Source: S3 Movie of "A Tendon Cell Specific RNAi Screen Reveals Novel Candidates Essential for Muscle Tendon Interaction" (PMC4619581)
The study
The authors use RNAi driven in Drosophila tendon cells to look for genes that matter for the connection between the dorsal longitudinal muscles (DLMs, indirect flight muscles) and their tendon cells in the pupal thorax. One gene followed up is Tango1, an endoplasmic reticulum exit protein known for its role in collagen secretion.

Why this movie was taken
To watch DLMs and tendon cells live in an intact pupa, with no dissection and the cuticle left on, while Tango1 is knocked down in tendon cells (sr-Gal4, UAS-myr-mRFP, mhc-tau-GFP / UAS-tango1-RNAi). Green is MHC-tau-GFP, marking DLMs; red is membrane-targeted RFP, marking tendon cells. The view is of the anterior end of the DLM and the dorsal-anterior tendon cell cluster. Single panel, confocal; recorded from about 20 h 30 min after puparium formation, every 10 min for 4 h 40 min. The clock is hr:min. Scale bar 15 µm. Focus was reset at 02:20 because of drift, so the frame shifts slightly there. There is no control in this movie.

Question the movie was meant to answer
How do the anterior end of the DLM and the tendon cells behave relative to each other over this period when Tango1 is reduced in tendon cells?

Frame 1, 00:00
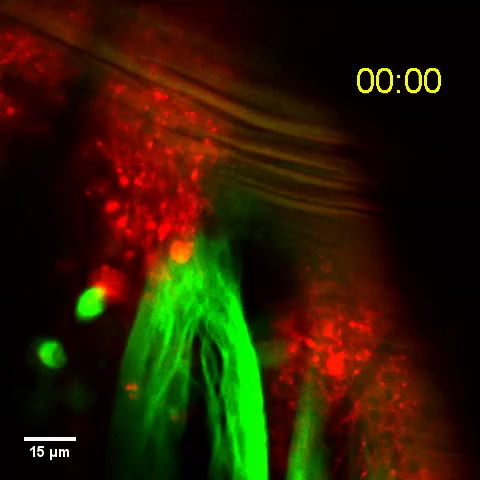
The system is a muscle-tendon junction under construction in the pupal thorax. DLM myotubes grow on remodelled larval muscles that split and take up fusing myoblasts. Tendon cells are epidermal cells expressing Stripe that remain anchored to the cuticle and send processes from their basal side to the muscle ends. In other work, integrins on both cells grip a shared extracellular matrix, and the junction must hold as the muscle shortens and tension builds. Tango1 helps bulky cargo such as collagen leave the ER, so its loss from tendon cells might starve this junction of matrix, or stress the cells more generally. The movie tests whether tendon and muscle stay together.

At about 20.5 h APF they are still in contact, or nearly so: the anterior DLM tip, marked by MHC-tau-GFP, abuts the lower edge of the myr-mRFP tendon cluster, with slight signal overlap on one flank. Tau-decorated microtubule bundles run lengthwise and converge on this end, while clefts separate them further back, consistent with splitting myotubes. The tendon membrane label is largely in bright puncta, possibly endosomes or cell fragments; without a control, I cannot attribute this to the knockdown. The isolated round GFP-positive bodies may be muscle remnants or blood cells that engulfed them.

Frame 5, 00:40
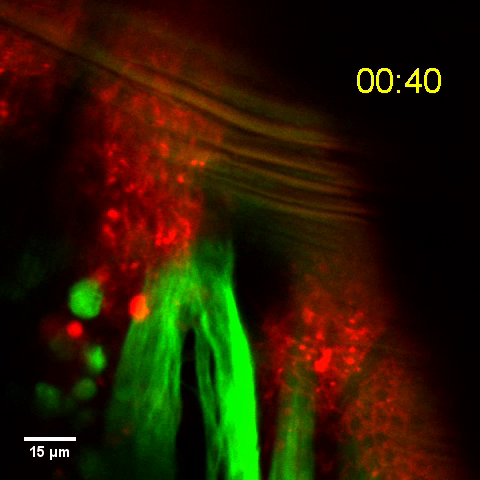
The muscle-tendon contact holds through these 40 minutes: the anterior DLM end still abuts the lower edge of the tendon cluster and has neither clearly retreated nor advanced. Attachment therefore survives so far, although contact alone does not show that the matrix link is mature or can bear load. The cleft between myotubes persists, and the apparent straightening of the microtubule bundles could reflect a slightly different focal plane, since the neighbouring epidermis also comes into clearer view.

The livelier activity is beside the junction. Round bodies change position and number between frames, and several now cluster along the muscle flank. Some carry both MHC-tau-GFP and myr-mRFP signal, which favours roaming blood cells that have engulfed muscle and tendon debris over static remnants, though superimposed bodies remain possible. The double-labelled body at the DLM tip is probably one of these, so it should not be counted as junctional overlap. Tissue remodelling could supply such debris without any knockdown effect.

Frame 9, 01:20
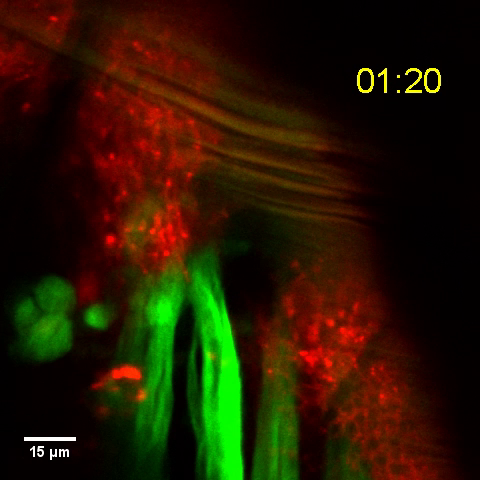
The muscle-tendon contact still holds, but the anterior DLM end is changing shape. The cleft opens about 5 µm closer to the tip than at 00:40 and now reaches almost to it, leaving two more distinct myotube ends against the ragged lower tendon edge, and the inner flank of one has thinned. This could be continued splitting or early compaction. However, the muscles shift sideways by about 4 µm while cuticle and epidermis move about 2 µm the same way, so whole-animal drift and a change of plane could account for part of it. The tips' small retreat, a few micrometres at most, is not yet convincing shortening or detachment.

The bright swelling near one tip probably is not muscle contraction: a round GFP-positive body appears at the flank around 01:00 and seems to move over the myotube. Another diffuse GFP patch within the tendon cluster may be a similar cell rather than an invading muscle process.

The RFP-rich body formerly at the tip apparently travels about 20 µm back along the muscle and flattens into a crescent, strengthening the case for motile, debris-laden blood cells.

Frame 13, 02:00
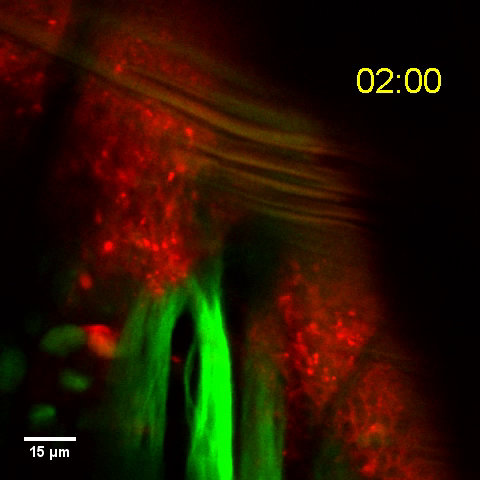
The DLM is drawing back from the anterior cuticle, and the tendon cells appear to lengthen with it rather than let go. The main myotube tips now lie roughly 5-8 µm further back. The lower edge of the myr-mRFP cluster has moved with them, so no gap opens, while the upper cluster and cuticle move much less. This strengthens the case for early muscle shortening, with tendon processes probably being pulled or extending along the muscle axis. Focal drift could still exaggerate the change, particularly in the fading outer myotube. A faint GFP strand above the inner tip could be a trailing process or out-of-focus muscle. Reduced Tango1 has not caused visible detachment so far.

The swelling at 01:20 was gone ten minutes later, consistent with a passing cell. Another GFP-positive body seems to move from the flank to the tendon edge, overlaps it, then disappears from view by 02:00. Such transient overlaps probably reflect blood cells carrying debris, not muscle entering the tendon.

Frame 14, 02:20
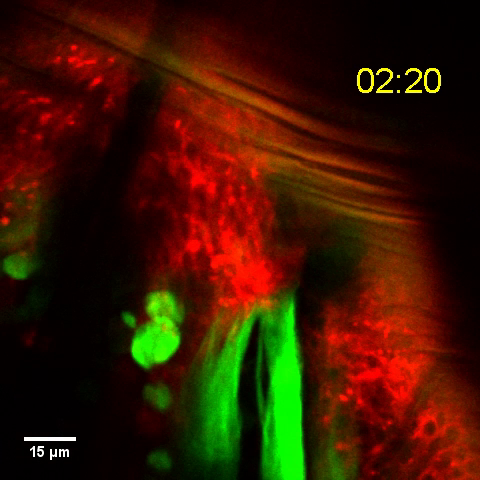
The muscle-tendon junction is still intact, and the refocusing at this time point shows its structure more clearly, so sharper detail should not be read as 20 minutes of growth. Tendon membrane carrying myr-mRFP now resolves into elongated strands running roughly along the muscle axis and gathering into a dense mass at the DLM tips. The earlier punctate look was therefore partly a matter of focal plane. Fine RFP-positive streaks extend among the MHC-tau-GFP bundles of the inner myotube, suggesting that tendon processes interdigitate with the muscle end, although overlap in depth could mimic this.

Relative to the cuticle, the brighter tip sits roughly 2-4 µm further back. The refocus makes that figure uncertain, but it did not bring the tips forward again, so lost focus alone probably does not explain their retreat by 02:00. The GFP strand above one tip is no longer visible, so it was probably out-of-focus muscle.

A group of bright round GFP-positive cells beside the junction contains small RFP-positive spots, supporting phagocytic blood cells carrying mixed debris, but refocusing may simply have revealed them.

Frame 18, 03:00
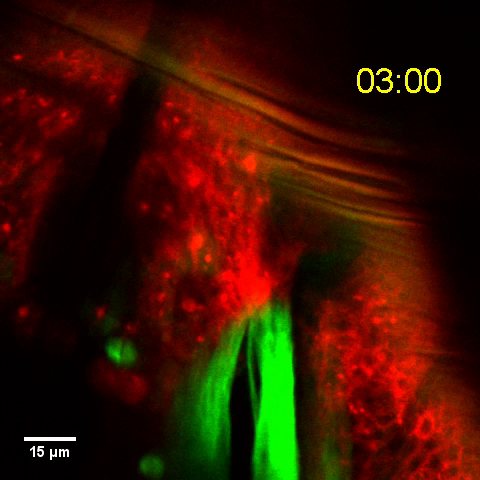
The DLM keeps drawing back slowly while the tendon cells stay attached. Relative to the cuticle, which itself drifts by about half a micrometre, the myotube tips sit only about 1-2 µm further back than at 02:20, and the dense myr-mRFP mass follows without a gap. It also narrows into a tighter strand above the tips, as expected if tendon processes bundle or stretch under muscle pull, though tension is not measured here. The inner myotube's end has tapered, perhaps by compaction, but its fainter flank may also be leaving the focal plane. The RFP-positive streaks within that myotube have faded, so the interdigitation I suggested at 02:20 remains unproven.

Beside the junction, the bright GFP-positive cells leave view within 20 minutes. Smaller GFP-positive bodies then border a dark pocket in the tendon cluster, and a GFP-positive streak briefly bridges tendon flank and muscle before vanishing. These are probably blood cells squeezing between processes; the pocket could be an unlabelled cell or simply a space.

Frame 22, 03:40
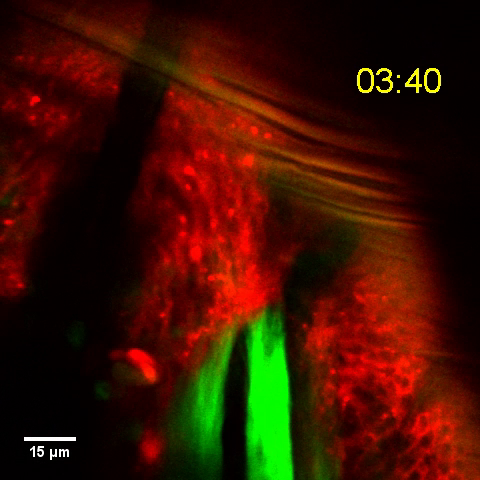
The muscle-tendon junction still holds, and the DLM's retreat remains slow. Relative to the cuticle, both myotube tips sit only about 1-2 µm further back, with tendon membrane following each. Muscle and neighbouring epidermis also shift sideways together, so some of this may be tissue drift rather than shortening.

The clearer change is within the brighter myotube, which takes in the slender GFP strand lying in the cleft. The space between them closes progressively from behind toward the tip, and by 03:40 strand and myotube form one body. The bright part therefore widens from about 10 to 12.4 µm, while the width including the strand stays near 13 µm. This looks like a side bundle joining rather than compaction, although a shift in depth could bring the two together in the image.

The tendon cells now show lengthwise strands across much of the cluster, converging on the muscle end, as expected of cells elongating along the line of pull. The dense mass at the tips has spread rather than tightened further, so the narrowing I described at 03:00 may have been partly focal. GFP-poor notches deepen in the brighter tip; tendon processes might be indenting it, but no RFP fills them.

Beside the muscle, a round, weakly double-labelled body acquires an RFP-rich crescent by 03:30, probably engulfed tendon debris in a blood cell.

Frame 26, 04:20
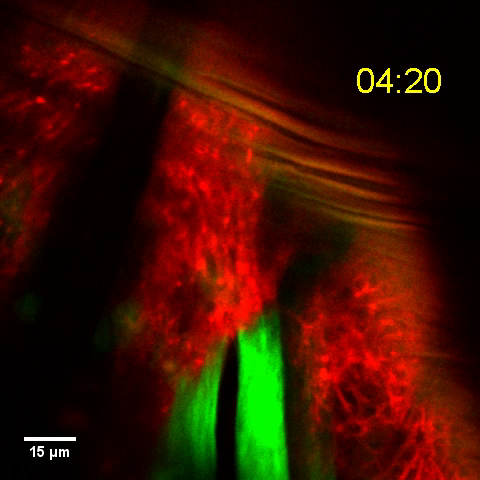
The tendon cells keep following the DLM, whose retreat quickens, and their contact with it still holds. Relative to the cuticle, the brighter myotube's tip sits about 2-3 µm further back and the fainter one's about 5 µm, in each case more than over the previous 40 minutes. Muscle and nearby epidermis again shift sideways together, so tissue drift contributes. The fainter tip now ends distinctly behind its partner, yet RFP-labelled tendon membrane fills in above it, as expected if processes lengthen with each myotube separately. The cleft narrows slightly, giving no sign of further splitting.

The GFP-poor notches in the brighter tip become shallower, which weakens my suggestion that tendon processes were indenting it. Diffuse GFP inside the tendon cluster shifts around the dark pocket without joining the muscle, so a wandering cell remains likelier than a muscle process.

Beside the junction, large RFP-filled bodies give way to a GFP-rich crescent by 04:10, and both are gone ten minutes later, consistent with roaming phagocytes. Reduced Tango1 has not visibly broken the attachment, but without a control I cannot say whether this elongation is normal.

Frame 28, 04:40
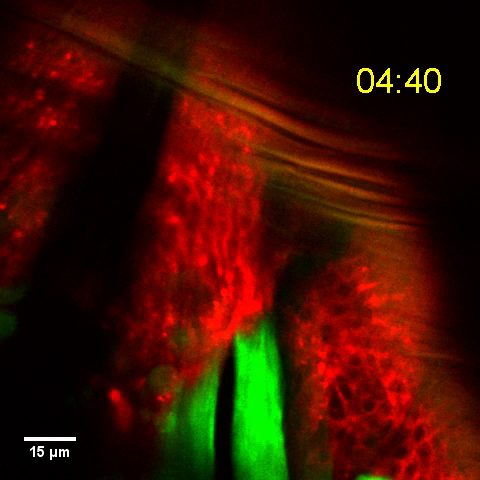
The tendon cells remain joined to the DLM at the last time point, about 25 h APF, and lengthen as it creeps back. Relative to the cuticle, the brighter myotube's tip retreats another 1-2 µm and the fainter one's perhaps 2-4 µm, with no gap opening. The myr-mRFP strands are more distinct and converge on the brighter tip, consistent with tendon processes aligning under pull, although sharper focus could contribute.

Weakly GFP-positive round bodies and RFP-bright spots now gather beside the fainter tip, blurring its outer edge, while an elongated RFP-rich body shifts several micrometres forward along the flank. These are probably debris-laden blood cells. The diffuse GFP within the tendon cluster fades without joining the muscle, again against a muscle process.

Over the movie, the tips retreat by roughly 10-20 µm, allowing for the refocus, and the tendon cells follow. Reduced Tango1 therefore does not visibly break contact in this window; whether the elongation is excessive, or the junction would fail later, needs a control and longer imaging.

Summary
A DLM and its tendon cells act as one mechanical chain: the muscle can shorten only against an anchor, and tendon cells link its end to the cuticle. At 00:00 (about 20.5 h APF) the anterior DLM tip already abuts the tendon cluster. From 01:20 to 02:00 the myotube tips draw back from the cuticle by roughly 6-8 µm, and the lower tendon edge follows. They do not spring forward when focus is reset at 02:20, so lost focus alone probably does not explain this. Retreat then continues slowly to 03:40 and faster to 04:40, in all by about 6 µm for the brighter myotube's tip and 8-9 µm for the fainter one's, after allowing for 1-2 µm of cuticle drift; changes of plane may still contribute. Tendon membrane fills the lengthening distance, with strands increasingly aligned along the muscle axis by 03:40-04:40. This is the direction of normal development, in which DLM myotubes compact from about 20 to 30 h APF while tendon cells form long extensions (PMC6453563). Round bodies carrying both labels, probably phagocytic blood cells, come and go beside the junction.

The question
The DLM's anterior end moves away from the cuticle, and the tendon cells stay in contact and elongate with it; no gap is seen between them. The movie answers this clearly as a description, best in 02:20, 03:40 and 04:40, which share one focus setting; 00:00 and 01:20 show the earlier contact. It answers only partly what reduced Tango1 does. In the paper's movie without knockdown (S1), contact also holds, and the tips keep their place within about 3 µm over the last 2.5 h, but I could not match its age to this one. So the kind of behaviour looks normal, while I cannot say whether its extent or speed is. Nor do the frames show knockdown strength, matrix or tension. Contact survives to about 25 h APF, but a weak junction could still fail later.

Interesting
1. The brighter myotube's bright part thickens from about 9.5 to 13 µm between 02:20 and 04:40, mostly by 03:40, as a slender strand closes onto it. The width including the strand barely changes, so a joining bundle explains more than compaction does. Confidence: moderate for the joining, low for compaction, because depth is not seen. Test: volume z-stacks of whole DLMs with a membrane and nuclear marker, in control and knockdown.

2. The two myotube tips retreat unequally, yet tendon membrane reaches each. Tendon processes may pair with individual myotubes and lengthen separately. Confidence: low to moderate, because the fainter tip may be leaving focus. Test: mosaic labelling of single tendon cells, then laser cuts to measure recoil.

3. Double-labelled bodies, with RFP-rich crescents at 01:20 and 03:40, probably are blood cells clearing muscle and tendon debris; in early pupae, blood cells carry larval muscle fragments (PMC12393715). Similar GFP-positive and RFP-positive bodies roam in S1 without knockdown, so Tango1 loss is not needed to produce them. Confidence: moderate for phagocytes, low for any Tango1 effect on their number. Test: a blood-cell marker with a lysosome dye, plus cell-death and ER-stress reporters, with counts against stage-matched controls.

